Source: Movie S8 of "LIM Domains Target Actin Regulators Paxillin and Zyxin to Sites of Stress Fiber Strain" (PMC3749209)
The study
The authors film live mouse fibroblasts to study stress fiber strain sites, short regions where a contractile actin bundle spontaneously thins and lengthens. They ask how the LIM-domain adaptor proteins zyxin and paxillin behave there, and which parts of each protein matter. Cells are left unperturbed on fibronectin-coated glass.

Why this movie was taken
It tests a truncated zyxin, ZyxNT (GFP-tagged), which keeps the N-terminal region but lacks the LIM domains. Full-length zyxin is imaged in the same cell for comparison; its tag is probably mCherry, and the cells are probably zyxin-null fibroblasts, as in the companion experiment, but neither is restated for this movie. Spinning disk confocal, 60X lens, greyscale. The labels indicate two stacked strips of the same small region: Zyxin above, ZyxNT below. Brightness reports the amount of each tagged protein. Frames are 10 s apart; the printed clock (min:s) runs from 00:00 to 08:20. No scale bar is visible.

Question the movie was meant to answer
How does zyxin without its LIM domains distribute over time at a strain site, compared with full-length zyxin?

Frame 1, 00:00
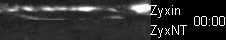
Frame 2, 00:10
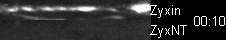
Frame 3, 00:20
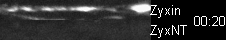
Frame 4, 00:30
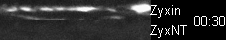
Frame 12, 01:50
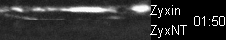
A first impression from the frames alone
Measurable slow lengthening comes about a minute before the steep zyxin loading. The far-side patches already move away from the plaque in the first minute, while the kymograph across the tail stays dim until about frame 8 and then rises steeply over roughly three frames. Earlier work placed zyxin arrival within seconds of strain. The lag suggests that recruitment follows a threshold of strain or strain rate, or needs a structural change in actin that slow creep does not produce. One event cannot separate these, and the patch was already saturated, so early gain inside the core may be hidden.

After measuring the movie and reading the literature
The dim fiber tail was not yet stretching
In this one event a contractile fiber lengthens slowly for about a minute before zyxin floods its dim tail, but the tail was not the part stretching: the stretch was inside an already zyxin-rich patch, which gained some zyxin as it lengthened.

Two things could not be tested here: whether the tail itself stretches when it loads, and whether zyxin needs a threshold of strain. The film has no actin channel and the bright patch is saturated.

A strain site is a short stretch of contractile bundle that gives way, lengthens and collects the repair protein zyxin. The first reader saw the fiber lengthen for about a minute before zyxin rose steeply, and suggested that slow creep is not enough to recruit it.

The timing is real in this one event. Far-side patches move away from the plaque at 0.65 px per frame from the start, while the plaque moves about 1 px. The tail stays flat through frame 7, then fills over frames 8-12.

But the comparison joins two pieces of fiber. By frame 7 the left flank of the bright patch has moved 3.8 px with the far-side patches, while its right flank and the dim tail have hardly shifted. The tail was dark while it was not stretching. The stretching piece was the patch, already bright when filming began. Its zyxin total grew about 5% per frame from the first frames. This gain is modest: the center of the patch is nearly flat through frame 6, and total zyxin trails displacement, 13% against 23%. New length was filled at about the existing density, where stretch alone would have thinned it. When the fiber sped up near frame 6, the tail followed about 13 s later, consistent with the published 'within seconds'.

Other movies speak partly for the reader. In S4 and S7, the 2 other zyxin movies measured, the site starts dark and flanking marks move for about 40-60 s before zyxin climbs. So gain from the first movement is seen in only 1 of 3 zyxin movies. A threshold, a need for broken filaments, or early gain too faint to see would all give this. S4 argues against a simple rate rule, since zyxin gain peaks before speed. S3 resembles the main film: one segment gains paxillin slowly, then its neighbor jumps, making two-segment loading 2 of 4 measured movies.

The lag is therefore real and recurs, but this film's tail is poor evidence for a threshold. The paper shows the event in Fig 5F without comment, and Fig 2E already plots actin thinning well before zyxin. What is left as new is a spatial detail of one event. Nearest outside work follows zyxin arrival after imposed damage and force-dependent zyxin assemblies on broken filaments. A test would be unsaturated zyxin with actin at 1-2 s, filmed from before loading at many sites.

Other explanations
(1) A threshold of strain, strain rate or filament damage before strong binding: about 35%, not exclusive of the above. FOR: S4 and S7 show about 40-60 s of movement with little zyxin; in S4 the lengthening is local, with marker 47 still while 66 moves; S8 gain steepens after frame 6. AGAINST: in S8 the dim tail that suggested it was not stretching; in S4 zyxin gain peaks at frame 12, before speed at frame 15, which does not fit a simple rate rule. No graded-strain test exists.
(2) Early gain too faint to see in dark sites: cannot be excluded; ZyxLO in S7 rises 77.4 to 80.9 over frames 1-6.
(3) Whole-fiber sliding, under 5%: right flank, right marker and plaque hold while the left flank moves.
(4) Drift, focus or display artefact, under 5%: plaque drift about 1 px; the tail is unsaturated at onset.

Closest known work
PMC3749209 (source, opened): nearest. Same event in Fig 5F, and the lag of zyxin behind actin thinning in Fig 2E. Left as new: where along the fiber the early lengthening lies relative to where zyxin loads, in one event.
PMC3711034 (passages read): AFM damage; thinning and elongation, then zyxin/paxillin accumulation with fitted kinetics. Imposed damage; no creep phase or threshold in the passages read.
PMC11118565 (passages read): purified zyxin forms force-dependent assemblies bridging broken filaments; a possible structural trigger. No slow phase in the passages read.
PMC5477492 (passages read; relevant section truncated): zyxin recruited to strained sites on stress fibers under RhoA activation.
The original strain-site paper (reference 6 of the source) did not come up in my searches and was not read.

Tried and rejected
Single-line kymograph as the measure of loading: it sits in the tail. Off-axis rows as an unsaturated proxy: upper rows fall and lower rows rise as the fiber shifts vertically. Masked Gaussian fits: noisy; center nearly flat through frame 6 (against my reading), total up 18%. Peak-following of the right marker jumped into the patch after about frame 17; patch 60 and patch 13 lost lock late; S7 left markers lost lock. The S4/S7 lag script crashed after printing the S4 series: no S7 marker-bounded total and no cross-movie lag coefficient is claimed. In S4 the bounded total rises about 10% by frame 11 while the bounded length grows about 5 px, so density does not rise.

